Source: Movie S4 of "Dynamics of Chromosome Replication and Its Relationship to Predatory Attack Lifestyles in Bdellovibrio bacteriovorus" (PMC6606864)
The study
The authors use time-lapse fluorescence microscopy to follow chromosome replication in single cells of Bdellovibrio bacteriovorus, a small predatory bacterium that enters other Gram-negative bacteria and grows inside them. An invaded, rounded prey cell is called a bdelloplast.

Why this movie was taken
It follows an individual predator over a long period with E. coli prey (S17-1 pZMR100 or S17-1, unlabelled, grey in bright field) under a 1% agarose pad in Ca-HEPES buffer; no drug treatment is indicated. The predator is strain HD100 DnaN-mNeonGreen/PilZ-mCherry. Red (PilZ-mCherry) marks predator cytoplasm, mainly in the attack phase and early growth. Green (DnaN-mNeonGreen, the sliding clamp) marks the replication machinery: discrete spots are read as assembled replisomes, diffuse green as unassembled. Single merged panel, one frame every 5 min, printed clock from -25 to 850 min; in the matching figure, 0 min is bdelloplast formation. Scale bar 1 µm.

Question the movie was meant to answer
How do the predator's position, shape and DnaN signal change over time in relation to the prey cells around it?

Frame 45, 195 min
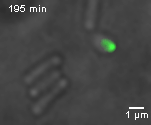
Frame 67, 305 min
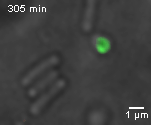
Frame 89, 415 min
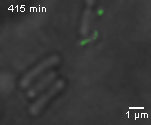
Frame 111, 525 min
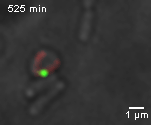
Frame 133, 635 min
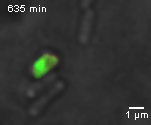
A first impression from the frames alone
A long, apparently undivided filament leaves one prey and invades a second. The frames show a body about 3 µm long leaving the first host at 405-415 min, crossing open ground, and lying wholly inside a new host by 490 min. No separate daughter is seen. In the usual cycle the filament divides into attack-phase progeny before exit, and these then hunt. Here a growth-phase-length cell with DnaN clusters still present seems able to invade, so exit, division and invasion competence may be separable. Early exhaustion of a small first prey is a possible trigger (inference). Septa are not imaged, so a chain of joined cells is not excluded.

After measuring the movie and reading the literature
One predator filament uses two prey, already published
In one cell, a growing Bdellovibrio filament with no visible division left its first, smaller prey and entered a second, larger one, which is exactly the rare event the authors made this movie to show and already describe in their text and Figure 4.

No septum or membrane label exists in this movie, so whether the filament was truly undivided cannot be tested directly. My continuity test also came out against it in two frames: at 415-420 min, during exit, bright field between the top green spot and the rest falls to 3 and then -1 grey levels above background, as low as at a real gap between two prey rods (2-5). A dark prey rim lies beside the trace there, so the dip is ambiguous.

With that said, the reader saw a real event, in 1 of 1 filament followed. Bdellovibrio normally grows as a filament in one prey, divides, and only then leaves. Here, from 405 to 430 min, the predator uncoils out of its first bdelloplast and reaches the outermost cell of a nearby stack. At 425-455 min it lies stretched between prey and old host as one body, about 2.4-2.7 µm long, continuous in bright field. The prey rounds at about 470-485 min with the filament curved inside it, and no labelled cell is left at the first host. A short piece lost at 415-425 min remains possible. A different predator entering is unlikely, because the red that appears from 455 min spreads along the same body, including the part still outside, though with a few gaps.

It is not new. The paper has a section on this cell: the undivided filament escaped, kept a visible replisome, and completed its cycle in a second prey. Figure 4 outlines the same cell at the same times, through septation at 850 min, and Figure 5 draws the two-host route as a speculated alternative. The Discussion offers small first prey as an example cause. I measured about 2.5 µm for the first prey and 3.5 µm for the second, which fits but cannot show cause from one cell. A 2023 review repeats the finding.

None of the three other movies shows it: one is too short, and two show ordinary one-host cycles. The wider claim, that exit, division and invasion competence are separable, rests on one cell.

One detail is not discussed in the passages I read. Red PilZ-mCherry, the attack-phase label, is undetected around the predator from 270 to 450 min and returns at 455 min at second entry, while DnaN spots persist. It is visible in Figure 4G-I. A partial return to an attack-phase state is possible, but time outside prey, focus or display threshold would explain it too.

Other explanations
(1) Septated but attached chain, or a short piece lost at exit. For: bright-field dip at 415-420 min equal to a known gap, shorter trace at 420-455 than at 415, no septum label. Against: both green spots sit on one continuous ridge from 425 min and the body enters as a unit; no stray green cell in the field afterwards in frames 91-118, though it could leave the field. About 25%. (2) A different predator entered the second prey. For: red returns at 455 min, as in attack-phase cells, and frames are 5 min apart. Against: red spreads along the same body including the tail still outside, and no separate arrival is seen in frames 90-104. Under 5%. (3) Passive release by rupture of the first bdelloplast: concerns cause, cannot be tested here. (4) Tracking or splice artefact: no support. Under 2%.

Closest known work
PMC6606864 (source, opened): same cell, same event, same reading, including small prey; nothing of the reported finding is left as new. PMC11318664 (opened in passages): 2023 review restating that rarely an undivided filament exits and enters a second prey, perhaps from limited assessment of prey resources or size, citing the source. PMC7511926 (opened in passages): added DslA lysozyme with EDTA releases predators prematurely; it cites Ruby and Rittenberg 1983 on differentiation after premature release, which I did not open. Differs: release was forced, and no re-invasion by an undivided filament appears in the passages read. PMC10294633 (opened in passages): prey size sets binary or nonbinary division, by its abstract; no two-prey case in the matched passages. PMC6985089, PMC10482364, PMC10225642 (opened in passages): no two-prey case in the passages returned.

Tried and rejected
Looked for a break along the filament (possible at 415-420 min, none at 425-455), with the gap between two prey rods as a positive control; a daughter left at the first host, a second predator entering, repeated frames, and repeats in three other movies: none found. An earlier count gave the red-free period from the whole field and was affected by passing cells; replaced by a count around the predator. Green intensities were not compared because the movie is a thresholded, saturating merge. No length change is claimed because endpoints were hand-placed.

